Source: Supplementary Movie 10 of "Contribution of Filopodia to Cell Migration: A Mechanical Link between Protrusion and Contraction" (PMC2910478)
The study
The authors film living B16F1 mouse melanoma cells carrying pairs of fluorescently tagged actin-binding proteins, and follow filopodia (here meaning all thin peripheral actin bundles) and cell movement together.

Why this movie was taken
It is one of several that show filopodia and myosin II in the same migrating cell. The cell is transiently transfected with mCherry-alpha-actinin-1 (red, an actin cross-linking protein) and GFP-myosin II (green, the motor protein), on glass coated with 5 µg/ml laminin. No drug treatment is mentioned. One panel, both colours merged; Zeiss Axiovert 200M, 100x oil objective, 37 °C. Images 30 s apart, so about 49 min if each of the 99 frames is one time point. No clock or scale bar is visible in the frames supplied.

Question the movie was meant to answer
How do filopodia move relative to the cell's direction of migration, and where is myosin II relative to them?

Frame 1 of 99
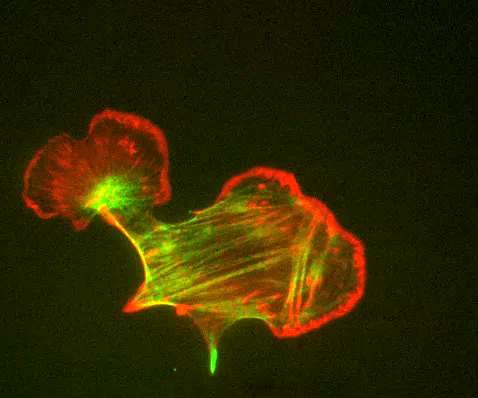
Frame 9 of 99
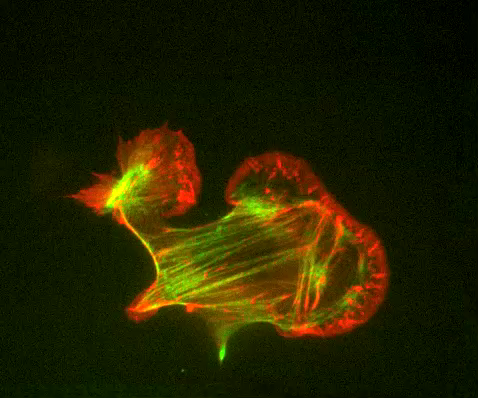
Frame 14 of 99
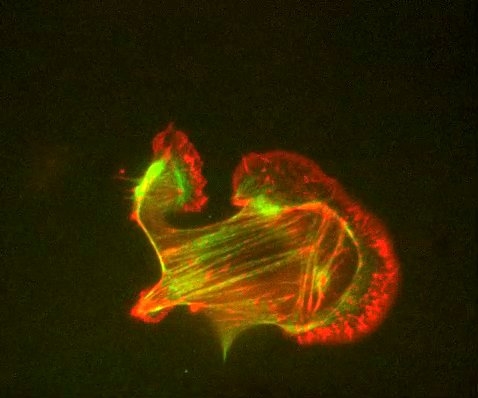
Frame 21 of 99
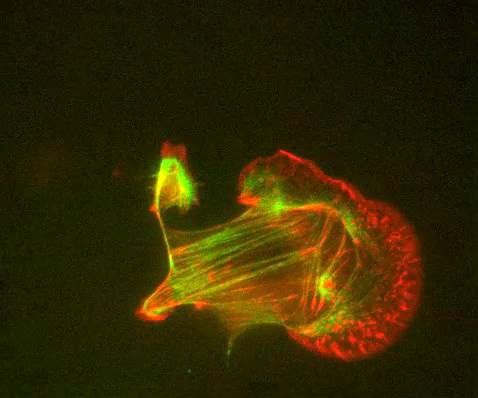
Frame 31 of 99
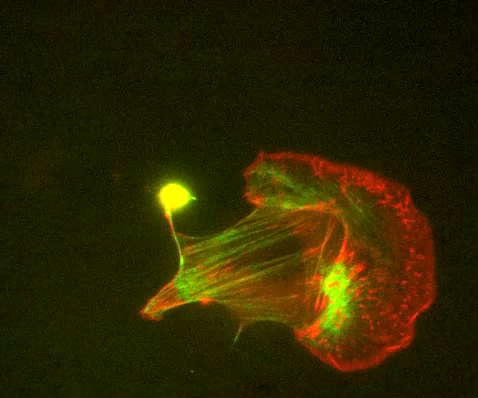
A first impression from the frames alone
Three edge collapses seem to share one order: the alpha-actinin rim fails first, then myosin II realigns. Seen: the fan loses its rim by about frame 3, before most of its retraction and before the diffuse myosin patch tightens into a bar (frames 6-12). The original front dims and notches around frames 56-62, and the myosin aggregate lengthens into a band mainly over 59-68. The waist-side flank of the upper lobe becomes ribbed and steps inward around 82-90, and the band's upper tip narrows and bends clearly by 90-94. Inference: myosin may be following the loss of protrusion, stabilising each turn rather than starting it. A repeat within one cell is more persuasive than any single event. The order is clearest at the fan and only suggestive at the other two edges.

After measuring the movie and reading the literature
Edge collapse does not consistently precede myosin change
In one turning melanoma cell, only one of three edge collapses showed the bright rim clearly failing before the myosin behind it tightened; in the other two, myosin started to extend before or together with the edge's retreat.

First, what could not be tested: cause. Nothing was perturbed, there is one cell with this label pair, and only an 8-bit merge exists. Everything below is timing.

The cell loses a left fan, then its broad right front, then the waist-side flank of its upper lobe. The first reader proposed that in each loss the alpha-actinin rim fails first and myosin II then realigns. The three collapses are real; a clear rim-first order appears in one of three.

At the fan it is a fair description. The rim-to-interior red ratio drops from 1.94 to 0.88 by frame 3, and the myosin patch is most elongated only at frames 7-8. But myosin is already dense behind that edge in frame 1, its signal begins rising with retraction at frame 3, and the movie does not show what came before.

At the broad front, a myosin aggregate assembles at frames 22-30 while the front is advancing. It is flat-topped until frame 51, then sends a tongue upward as a separate streak appears above it. Retraction sweeps up the front over frames 56-64. Myosin onset precedes sustained retraction in 14 of 15 rows (median 5 frames, somewhat inflated by the 4-pixel retraction criterion) and rim dimming in 10 of 15, with 3 the other way. Against this, myosin half-rise follows retraction in 10 of 16 rows, and onset nearly coincides with the edge's slowing. Neighbouring rows make one event. 'Mainly 59-68' is right for the bulk of filling but misses its start.

At the flank, the band tip begins growing at frames 77-78, with the first slow drift of the edge and before fast retraction at 82-91. The band's bend begins at 84-85, with or just after that retraction; the bend alone would not contradict the first reader.

Rim dimming is a poor marker in any case: the front rim falls from 212 to 86 grey levels over frames 1-25 while advancing 64 pixels.

Of three other myosin movies, one was measured. In Movie 7 a myosin band builds for over 20 frames before the measured front rows stop, though the panel edge censors the end. Files f8 and f5 were viewed only; f8 could favour either order.

The paper uses this movie for a turning cell whose lateral filopodia lack myosin, and gives no collapse sequence. A model already links myosin accumulation, edge retraction and turning, and biosensor work puts RhoA activity before retraction.

Conclusion, for this cell only: protrusion loss and actomyosin assembly are nearly concurrent. That myosin merely follows is not supported by two of three events; that it causes collapse is not shown.

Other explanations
(a) Rim failure first, myosin follows and stabilises the turn: for, fan (1 of 3), half-rise at the front in 10 of 16 rows, bend of the band at the flank, possibly f8 by eye; against, onset order at front (14 of 15 rows) and tip growth at flank and the rim control. Probability 0.15.
(b) Myosin drives each collapse: for, onset leads net retraction at front and flank; against, rows y 286-310 carry near-saturated myosin from about frame 29 while their edge only stalls, onset and edge slowing coincide within about 1 frame, and 3-4 rows have myosin after. No perturbation. Probability 0.15.
(c) Geometry: thinning cytoplasm concentrates and thickens the waist, raising epifluorescence without recruitment. For: both colours saturate in the collapsed fan. Against: a discrete separate streak at frames 53-57. No volume marker, so not excluded. Probability 0.05 as the main cause.

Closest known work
Nearest opened: PMC5705165 (passages), a model in which contraction redistributes myosin, strengthening contraction and edge retraction, and rear accumulation yields turning. Same: mutual edge-myosin feedback. Differs: theory, keratocyte-like, no rim marker.
PMC8942371 (opened, passages): in HT1080 cells high RhoA-GTP appears before retraction onset and Rac1-GTP is lowest at maximal protrusion speed. Differs: actomyosin explicitly not analysed.
PMC2910478 (source, opened): protrusion-retraction cycles and turning in the same cells; no rim-versus-myosin order.
PMC5206284 and PMC5863766: abstracts only.
What is left as new: only the descriptive timing in one cell; nothing of general standing.

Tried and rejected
Absolute rim brightness as a failure marker: more than halves during active advance. Whole-movie 20% myosin threshold: picked up earlier unrelated fibres, replaced by local baselines at frames 41-50. Maximum edge position: unstable on plateaus, replaced by a sustained 4 px drop, which agreed within 1 frame at two edge thresholds. Onsets in rows y 186-210 are noisy (frames 55-66). Not run: numerical timing in f8 and f5, cross-correlation over the whole edge, bleaching-corrected separate channels, volume correction. Cannot be run here: local myosin inactivation, local Rac or Arp2/3 inhibition, more cells under this label pair. Eight literature searches returned no measured alpha-actinin/myosin order in turning cells; a null from a word search is weak.

